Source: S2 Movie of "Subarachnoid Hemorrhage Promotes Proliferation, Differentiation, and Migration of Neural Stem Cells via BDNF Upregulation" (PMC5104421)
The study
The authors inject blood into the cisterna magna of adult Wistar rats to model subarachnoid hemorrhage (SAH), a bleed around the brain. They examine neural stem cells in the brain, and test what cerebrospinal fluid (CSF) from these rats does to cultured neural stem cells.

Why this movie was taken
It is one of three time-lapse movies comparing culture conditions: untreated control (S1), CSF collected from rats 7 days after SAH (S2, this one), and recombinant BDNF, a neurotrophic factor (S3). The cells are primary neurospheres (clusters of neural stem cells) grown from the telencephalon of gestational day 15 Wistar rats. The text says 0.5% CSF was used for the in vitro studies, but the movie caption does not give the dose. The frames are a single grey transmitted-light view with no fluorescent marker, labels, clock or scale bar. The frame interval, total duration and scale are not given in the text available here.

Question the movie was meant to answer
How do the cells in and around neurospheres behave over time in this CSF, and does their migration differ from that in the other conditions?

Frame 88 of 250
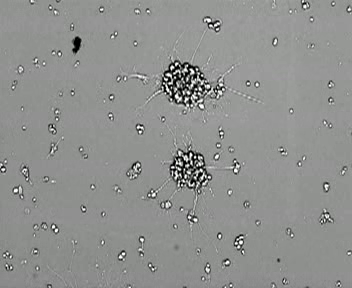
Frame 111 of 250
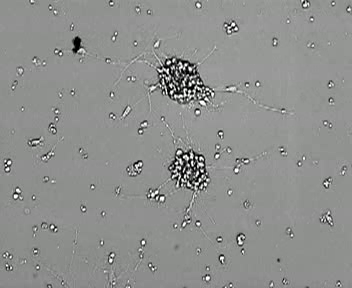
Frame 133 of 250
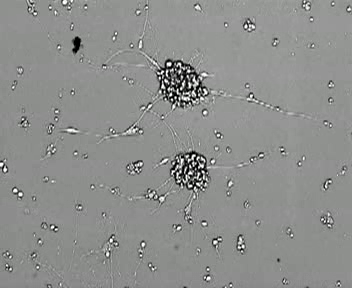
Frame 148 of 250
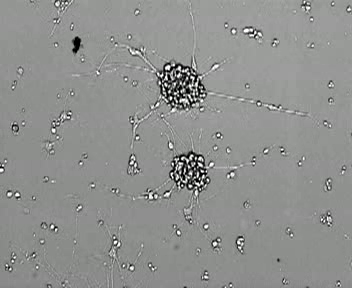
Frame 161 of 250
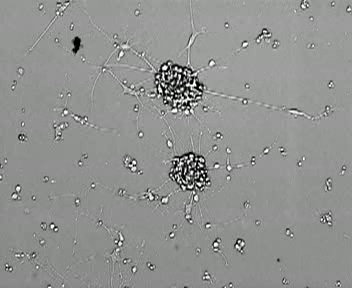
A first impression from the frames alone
An entire neurosphere core crawls, first toward its emigrant-rich flank and later also toward its neighbour. Seen: the upper core moves by most of its starting diameter (about 0.8 in the earlier tracking) while loose round cells around it stay put, so field drift does not explain it. The lower core, with strands leaving on several sides, barely moves. The movement turns partly toward the lower sphere once many strands span the gap, and the clear gap shrinks to about half or less. Inference: the sphere behaves as one body pulled by an unbalanced set of contractile processes, so emigrating cells may relocate their source. Alternative: rim or basal cells of the core crawl collectively. One sphere cannot show that CSF causes this.

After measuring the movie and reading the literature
A whole neural stem cell cluster slowly crawls
In a day-long movie, one of two attached clusters of neural stem cells shifted bodily by about three quarters of its own width over a still background, and what moves it, pulling strands or crawling at its rim, was not tested.

Neurospheres plated on Matrigel are usually read as fixed sources from which cells walk away. Here the source itself sometimes moves: 2 of 7 tracked spheres travelled more than half a diameter (1 of 2 in CSF, 1 of 1 in BDNF, 0 of 4 untreated). The decisive tests of cause, strand cutting and traction measurement, could not be run, and the substitutes did not support pulling by long strands.

In this movie the upper core travels 36 px, 0.75 of its starting diameter, left and later also down, while the background shifts 1.4 px and the lower core 7 px. Trailing and leading edges move the same way, so this is translation, although the core also grows by about 39%. At one image per 15 minutes over 24 hours it is under one diameter a day.

The directional story is weaker. The earliest bout (f77-102) runs left while a cell cluster and long strand sit on the right; two cells also leave to the left. The gap shrinks from 37 to 21.5 px, mostly after f163, but partly because the upper core enlarges, and the lower core does not move to meet it.

At f180-181 the far end of the long right-hand strand comes loose, a natural version of the proposed cut. Speed along the strand axis is unchanged (-0.247 and -0.253 px per frame) and the fitted step, +0.76 px, is not toward recoil. Placebo times vary by about 2 px, however, so only a recoil of about 3 px or more is made unlikely. Downward speed fell after release, within the same placebo range. The summed direction of radial fibres does not predict the path (p = 0.74), and the process-rich lower core stays put.

The BDNF core gives the opposite hint. Its lower tail bends and shortens, then the core slides upward at 0.88 px per frame for about two hours before stopping. That looks like release of a rear anchor, but it is one event.

The source paper discusses only cells migrating around the spheres; all its cultured-neurosphere figures are fixed stains. Whole-sphere motility is known: enteric neurospheres are motile and can fuse, and ganglia migrate along neurite bundles. This is a measured case of known behaviour in fetal forebrain spheres. Rim or basal crawling and strand pulling both remain open, and one field per condition cannot show a treatment effect.

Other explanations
1. Field drift or flow: excluded for S2 (1.4 px; neighbour nearly still). Real in S1 (24 px) and subtracted. Under 2%.
2. Segmentation error from attached cells: contributes, since the mask grows 39%, but the trailing right edge also moved 24 px left. As sole cause under 3%.
3. Asymmetric growth only: trailing edges also advance. About 5%.
4. Rim/basal collective crawling: compatible with no seen recoil and poor fibre match, but there is no direct evidence, as basal cells cannot be seen. About 45%.
5. Contraction of gap strands pulling the spheres together: the gap closes late, but the lower core does not approach; it might be anchored. About 20% as a contributor to the late turn.
6. CSF or BDNF causes core motility: movers were 1 of 2 (CSF), 1 of 1 (BDNF), 0 of 4 (control). One field each, with different sphere sizes and neighbours (two of the four S1 spheres are small). Cannot tell.

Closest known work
PMC10557225 (opened, passages), the nearest: enteric neurospheres, in networks or isolated, are motile and may fuse; ganglia slowly change shape and migrate along neurite bundles to fuse. Same: whole neural spheres moving and approaching process-linked neighbours. Different: mouse gut cells and often longer cultures; no displacement or force values in the passages read. Left as new: a drift-corrected displacement for attached fetal rat forebrain spheres (2 of 7), and two natural strand-loosening events with opposite hints.
Not opened, abstract openings only: PMC6728047 (co-oriented asymmetric outgrowth of chick ganglion explants); PMC5478281 (axon tension controls zippering in olfactory explants); PMC12822358 (neural crest clusters move by rear contractility and front protrusions, a possible mechanism for rival 4).

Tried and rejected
A texture mask let attached cells inflate the core, so it was replaced by a dark-pixel mask with stricter opening. The near-ring process vector agrees with S2 motion late (cos 0.34 to 0.97) but opposes it early (-0.32 to -0.87). The radial-fibre vector detects the long right strand (+1.03) but does not predict motion. The two disagree, so neither is used as support. The first strand-release fit looked precise (+0.79 +/- 0.42 px); placebo times showed a wider spread, so the claim was narrowed to recoil of about 3 px or more. The strand near the core shifted by about 4 px after release, so it was probably not firmly stuck there, but this measure is rough.

